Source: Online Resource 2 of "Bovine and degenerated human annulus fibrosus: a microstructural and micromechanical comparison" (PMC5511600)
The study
The authors stretch strips of annulus fibrosus, the outer ring of the intervertebral disc, under a microscope. Strips come from degenerated human discs removed at surgery (Pfirrmann grade 4 or 5) and from cow tail discs. They measure deformation within and between collagen bundles and lamellae.

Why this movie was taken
It is one of three examples of a region where two lamellae cross, here in a human sample. The grey image is label-free second harmonic generation from collagen, viewed along the disc radius. The strip is pulled horizontally in 1% steps to 6% applied strain; the seven frames appear to be the successive steps from 0 to 6%, not a continuous time series. No clock is shown; each image took about 20 s to acquire. Left: the image alone. Right: the same image, overlaid in the loaded state with a colour map of maximum shear strain calculated from tracked grid elements (colour bar in percent, blue and red at opposite ends). White bar 100 µm.

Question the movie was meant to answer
How do the two lamellae and their interface deform as the strip is stretched, and how is shear distributed across them?

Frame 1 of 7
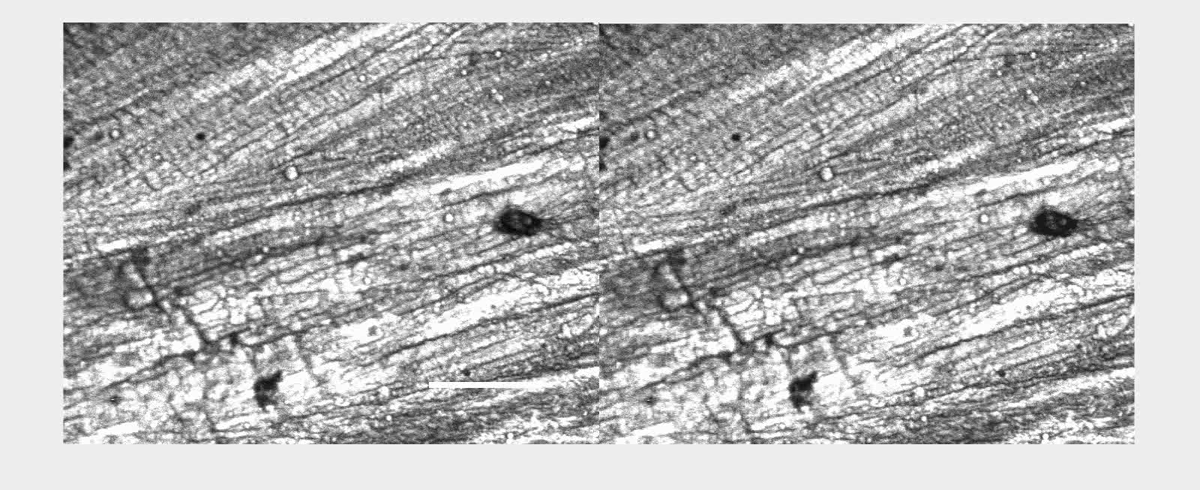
The annulus fibrosus holds in the pressurised disc core with concentric lamellae of mainly type I collagen bundles, whose direction alternates from one lamella to the next. As the disc bulges, bends or twists, the bundles carry tension, while the matrix between bundles and lamellae, known from other work to contain proteoglycans, elastic fibres and cross-bridges, lets them slide and reorient. Second harmonic signal comes only from fibrillar collagen, so that connecting matrix is silent here. The stretch will test whether this degenerated human tissue shears within its lamellae or concentrates sliding at their interface.

The tissue is now at its reference state, presumably 0% strain, with no shear map yet. One set of bundles runs obliquely to the pull and meets a second set lying closer to the pull axis; a dark, collagen-poor seam between them is probably the lamellar interface. The oblique bundles carry fine cross-striations, possibly residual crimp. Dark lines also separate neighbouring bundles within each lamella. The second lamella is already interrupted by a spindle-shaped void tens of micrometres long, perhaps a cell lacuna or small defect, and by a stepped cleft crossing its fibres. Because the cleft precedes loading, it could reflect degeneration or cutting, but not this stretch.

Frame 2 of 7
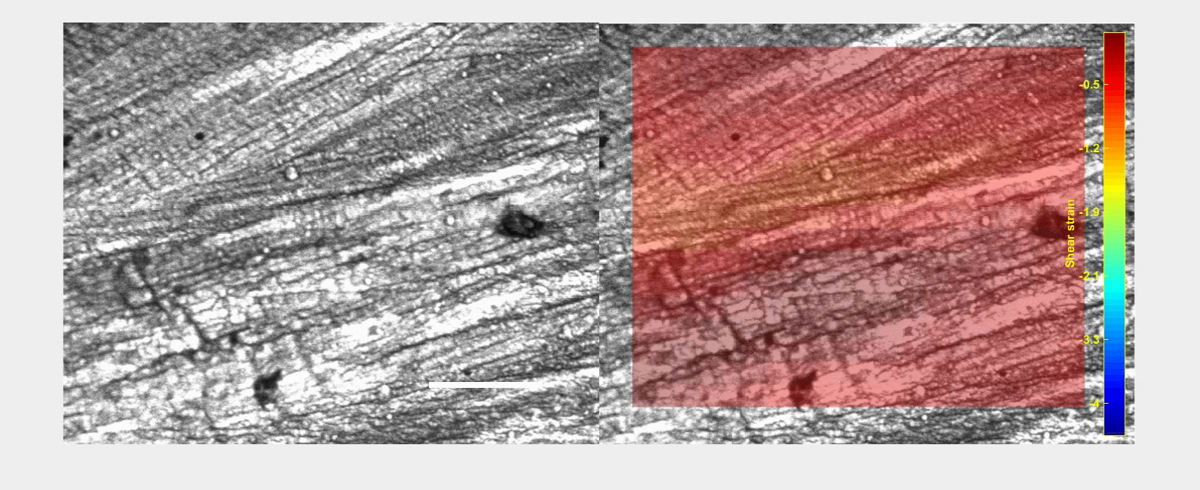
At this first step, presumably 1% strain, the lamellae are already deforming unevenly: shear begins in a band along their junction while most of the tissue barely shears. The scale is negative, so its upper end means little shear; the sign suggests that the map follows shear measured against the pull axes, and so would miss bundles that simply stretch or narrow along those axes. Most of both lamellae stay near or below about 0.5% in magnitude, whereas a band covering the seam and the neighbouring margin of the oblique lamella reaches roughly 0.8%, fading along the seam in one direction. Bundles at different angles to the pull probably elongate and rotate differently, and the compliant matrix joining them takes up the mismatch. The tracking grid is too coarse to tell slip at the seam from sliding between the adjacent oblique bundles.

The stepped cleft does not visibly open, and the bundle block beside it shows the least shear, so this existing defect is not yet where strain concentrates. The cross-striations persist, so any crimp is not visibly pulled out.

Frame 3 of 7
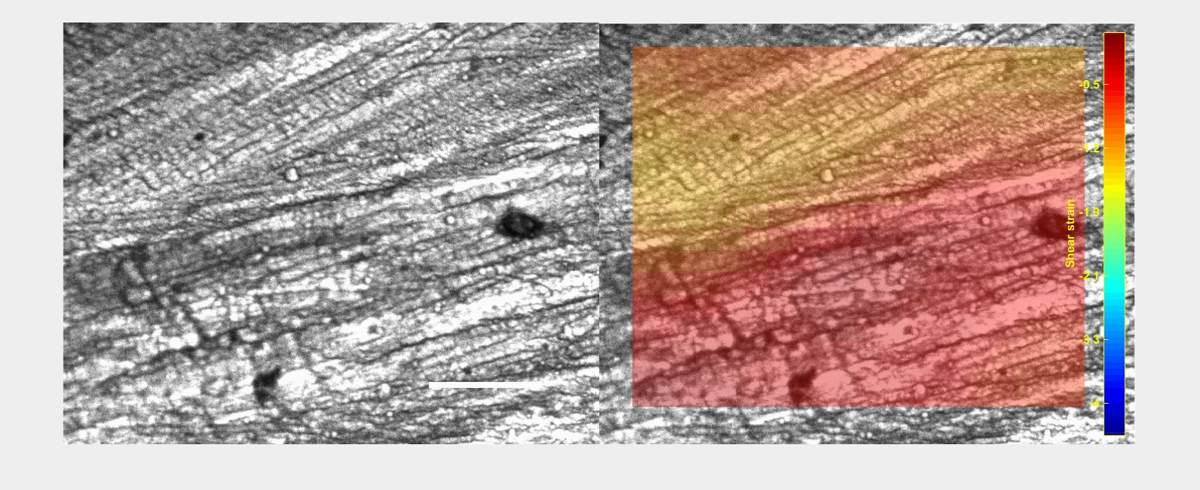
The oblique lamella now takes up most of the mapped shear. It reaches roughly 0.9 to 1.4% in magnitude across the oblique bundles, strongest beside the end of the seam near the cleft, whereas most of the second lamella stays near 0.3 to 0.6%. The second lamella is not inert, however: its collagen texture lengthens by a little under 1% along the pull and closes up by about 2% across it, a change the map largely misses. The earlier band now looks more like the start of deformation within the oblique lamella than sliding confined to the interface, because the steepest shear lies in the oblique bundles just beside the seam rather than on it.

Pulling the oblique bundles off-axis makes them turn by about one degree toward the load without measurably lengthening, which fits bundles sliding past one another. The second set turns by a similar amount, so both lamellae reorient. The mapped shear extends across the seam near the cleft's upper end, but the texture there loses most of its shear close to the seam, so that extension is probably grid averaging. The cleft itself does not widen, and the cross-striations persist.

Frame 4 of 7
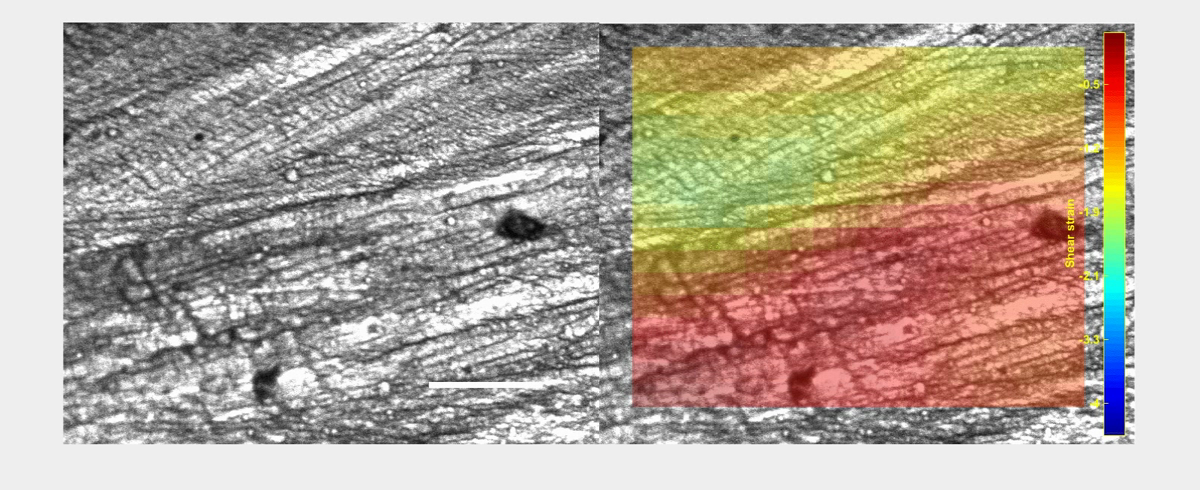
The added stretch, presumably taking the strip to 3%, raises shear mainly in the oblique lamella, but both lamellae change shape. Peak mapped shear in the oblique lamella rises from about 1.4% to 2% in magnitude, while most of the lamella closer to the pull still shows roughly 0.3 to 0.8%. Yet both have lengthened by only about 1 to 1.5% along the pull, and the second has closed up by almost 4% across it, more than the oblique one. Its bundles are therefore being drawn together and turned toward the load, a response this map barely registers.

The contrast across the seam has sharpened, with no dark gap opening along it. Tissue on either side instead moves closer together, so the lamellae appear pressed together rather than peeled apart. Within the oblique lamella, shear is uneven: it peaks in the bundles that converge on one end of the seam and is lower farther away. The bundles there are probably sliding past one another through compliant matrix, since they have not lengthened. The cleft keeps its width and the void its outline, so neither defect is visibly growing. The cross-striations remain and stand out more clearly than at the start.

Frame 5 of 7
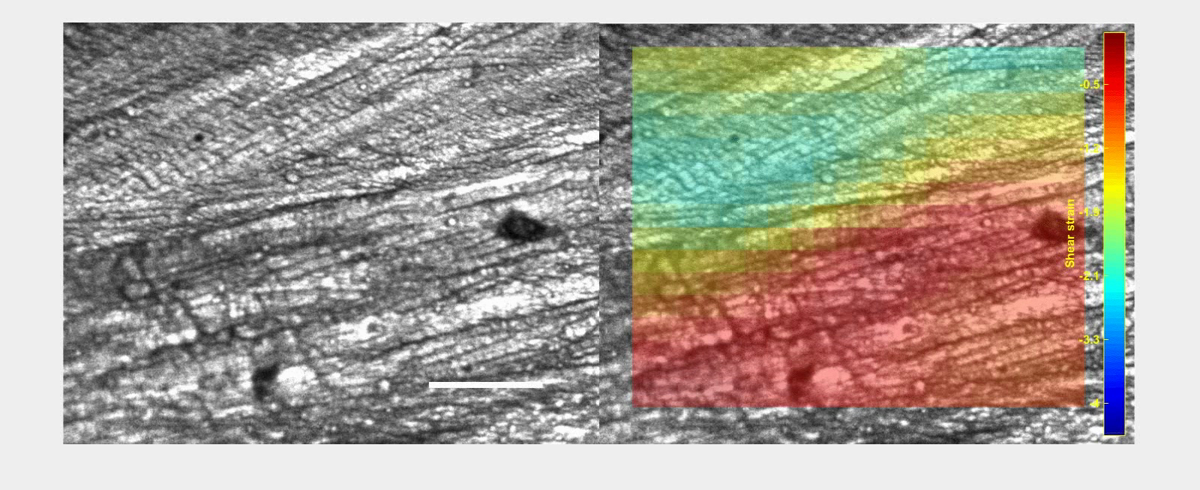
Shear now rises through the whole oblique lamella, but the bundles beside the seam still carry the most. At this step, presumably 4% strain, mapped shear is roughly 1.8 to 2.5% in magnitude, taking the scale as evenly spaced because one printed label is out of step. It remains high near the cleft end of the seam and reaches a similar value in bundles far from the seam, above the void, so the response is lamella-wide without being uniform. Finer texture motion shows steeper shear in the oblique bundles within about 45 µm of the seam than farther away. Interbundle layers there are probably taking more of the sliding.

The second lamella shows mostly 0.4 to 0.9% on the map, but has closed up by about 5% across the pull while lengthening by about 1.5%. Its bundles lengthen by at most about 1%, so resistance along the fibres is plausible; it does not mean that the lamella is undeformed. No gap opens along the seam, which narrows more than the tissue on either side, and neither the cleft nor the void grows markedly. The oblique bundles have turned by more than two degrees without lengthening, which supports sliding and reorientation over pulling out crimp.

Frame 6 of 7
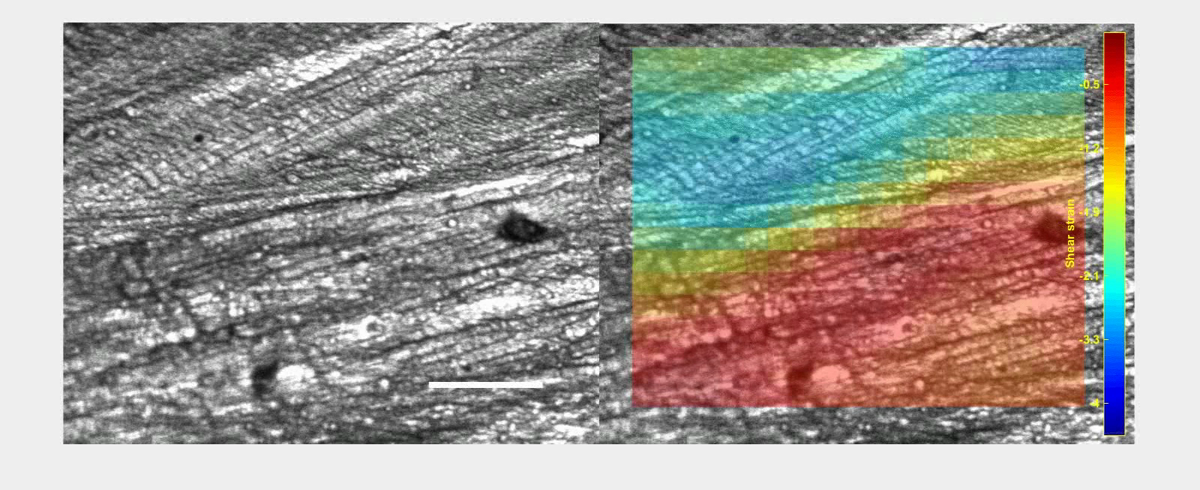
The oblique lamella keeps taking up the stretch without visibly failing: at presumably 5% strain, its mapped shear is roughly 2.1 to 3% in magnitude. Typical shear has gained about half a percent at each recent step, with no sudden jump, so the matrix joining its bundles is probably still deforming progressively rather than tearing. Whether that deformation is recoverable would need unloading to show. The bundles have turned about three degrees toward the pull and have not lengthened, so sliding and rotation probably account for most of this shear.

The second lamella stays mostly near 0.4 to 0.9% on the map, so the mapped mismatch grows, but it has closed up by about 6% across the pull. The seam closes even more, by some 8 to 9% across its immediate neighbourhood, and no gap opens, consistent with an intact attachment. Mapped shear still changes gradually where the lamellae converge beside the void. The void keeps its shape; the cleft looks less distinct, probably from a focal shift as the signal of this lamella fades, and has not measurably widened. The oblique bundles remain cross-striated.

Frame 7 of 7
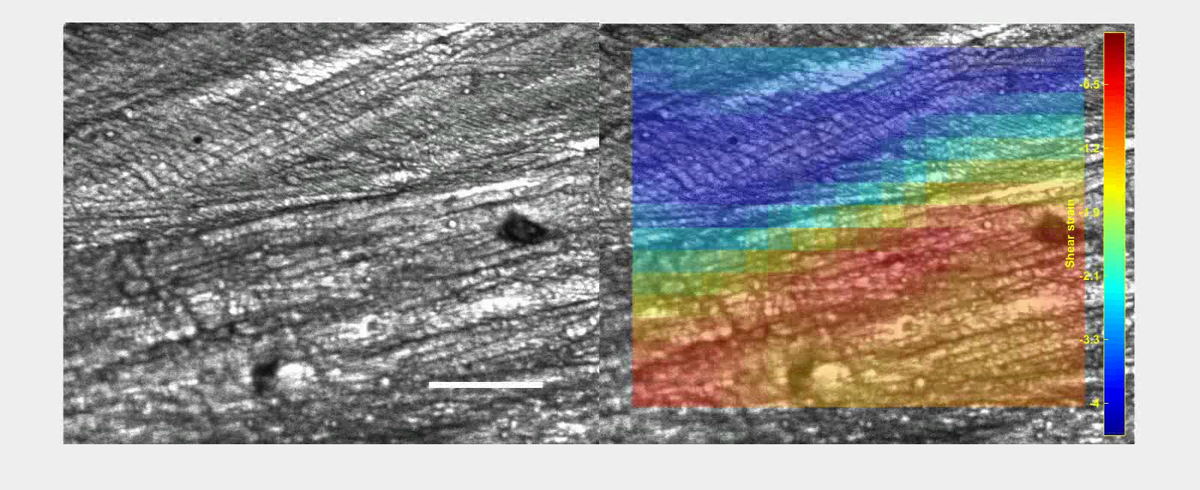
Both lamellae deform more in this last step, presumably to 6% strain. Mapped shear in most of the oblique lamella jumps from about 2.1-3% to roughly 3.2-4.1% in magnitude, nearly twice its earlier increments. The region lengthens along the pull by no more than in earlier steps, so extra local stretch does not explain the jump. Instead both lamellae close up faster across the pull, and the oblique bundles, now turned about four degrees, become roughly 1 to 1.5% shorter along their length. They are being sheared and perhaps slightly buckled rather than pulled taut; the interbundle matrix may be softening, but one step cannot show that.

The better-aligned lamella, mostly 0.4-0.9% on the map before, now reaches about 0.8-1.3%. The rise is clearest away from the seam. This lamella has also closed up by about 8% across the pull.

The seam lies on the mapped gradient with no gap. Finer texture motion shows two things the map blurs: shear peaks in the oblique bundles about 15 to 45 µm from the seam, and the seam itself narrows most, by about 11%. No slip step larger than about 1 µm appears along it. The void and cleft do not visibly enlarge, and the cross-striations are more conspicuous than at the start. The lamellae accommodate stretch by unequal internal shear, rotation and crowding while staying attached.

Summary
The annulus carries disc load along bundled collagen lamellae, joined by collagen-poor matrix that lets neighbouring bundles shift. In this degenerated human strip, two lamellae take up the stretch in different ways. At the reference state (frame 1, presumably 0%), oblique bundles meet better-aligned ones along a dark seam; a cleft and void already interrupt the second lamella. At presumably 1% (frame 2), mapped shear reaches about 0.8% in magnitude near the seam, then enters the oblique lamella, peaking at 1.4% and 2% (frames 3-4, 2-3%). By frames 5-6 (4-5%) it is mostly 1.8-2.5% and then 2.1-3% there, while the second lamella stays mostly below 0.9%. At frame 7 (6%), the oblique lamella jumps to about 3.2-4.1% and the second rises to around 1%. The second lamella is far from still: it closes up by about 8% across the pull, more than the oblique one (about 6%), while both lengthen by only about 1.5-3% along it. Both bundle sets turn some three to four degrees toward the load. The oblique bundles do not lengthen, so they probably slide and rotate rather than stretch. No gap opens at the seam, and neither defect visibly enlarges.

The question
The movie partly answers it. Frames 3-7 clearly show unequal deformation: the oblique lamella takes most of the shear measured against the pull axes, while the better-aligned one mainly narrows and rotates. The colour map seems to record only that first kind of shear; if narrowing and lengthening are included, the two lamellae distort by similar amounts. The interface lies on the mapped gradient, but finer texture motion shows the steepest shear in the oblique bundles about 15-45 µm from the seam, and the greatest narrowing, about 11%, at the seam itself. No slip step larger than about 1 µm is seen there. That favours an attached boundary that is squeezed, with sliding in the neighbouring bundles, over a separate slip plane. A sloping interface drifting through focus could add to the apparent narrowing. This is one region with no unloading, so it cannot show recoverability or represent degenerated tissue generally.

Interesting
First, both bundle sets lean the same way and differ by only about ten degrees, unlike the opposed obliquities known for neighbouring lamellae. This could be local merging or splitting of lamellae, which is known in the annulus (PMC7994907), or reflect strip orientation. The geometry is clear, its meaning uncertain; through-depth imaging could trace the bundles.

Second, the region narrows across the pull by more than twice what it lengthens. Work on human annulus also reports an axial Poisson's ratio above 1 under circumferential pull (PMC7653951), probably helped by bundles turning toward the load and fluid leaving the matrix. I am confident of the narrowing within the image plane; thickness was not imaged. Image stacks at each step would show whether tissue volume falls.

Third, the cross-striations in the oblique lamella do not fade with stretch but become more conspicuous as the bundles shorten slightly. Either crimp or slight buckling is being accentuated, or fibres of an oppositely inclined lamella are coming into focus. The strengthening is clear, the cause uncertain; depth stacks and polarised light could distinguish these.

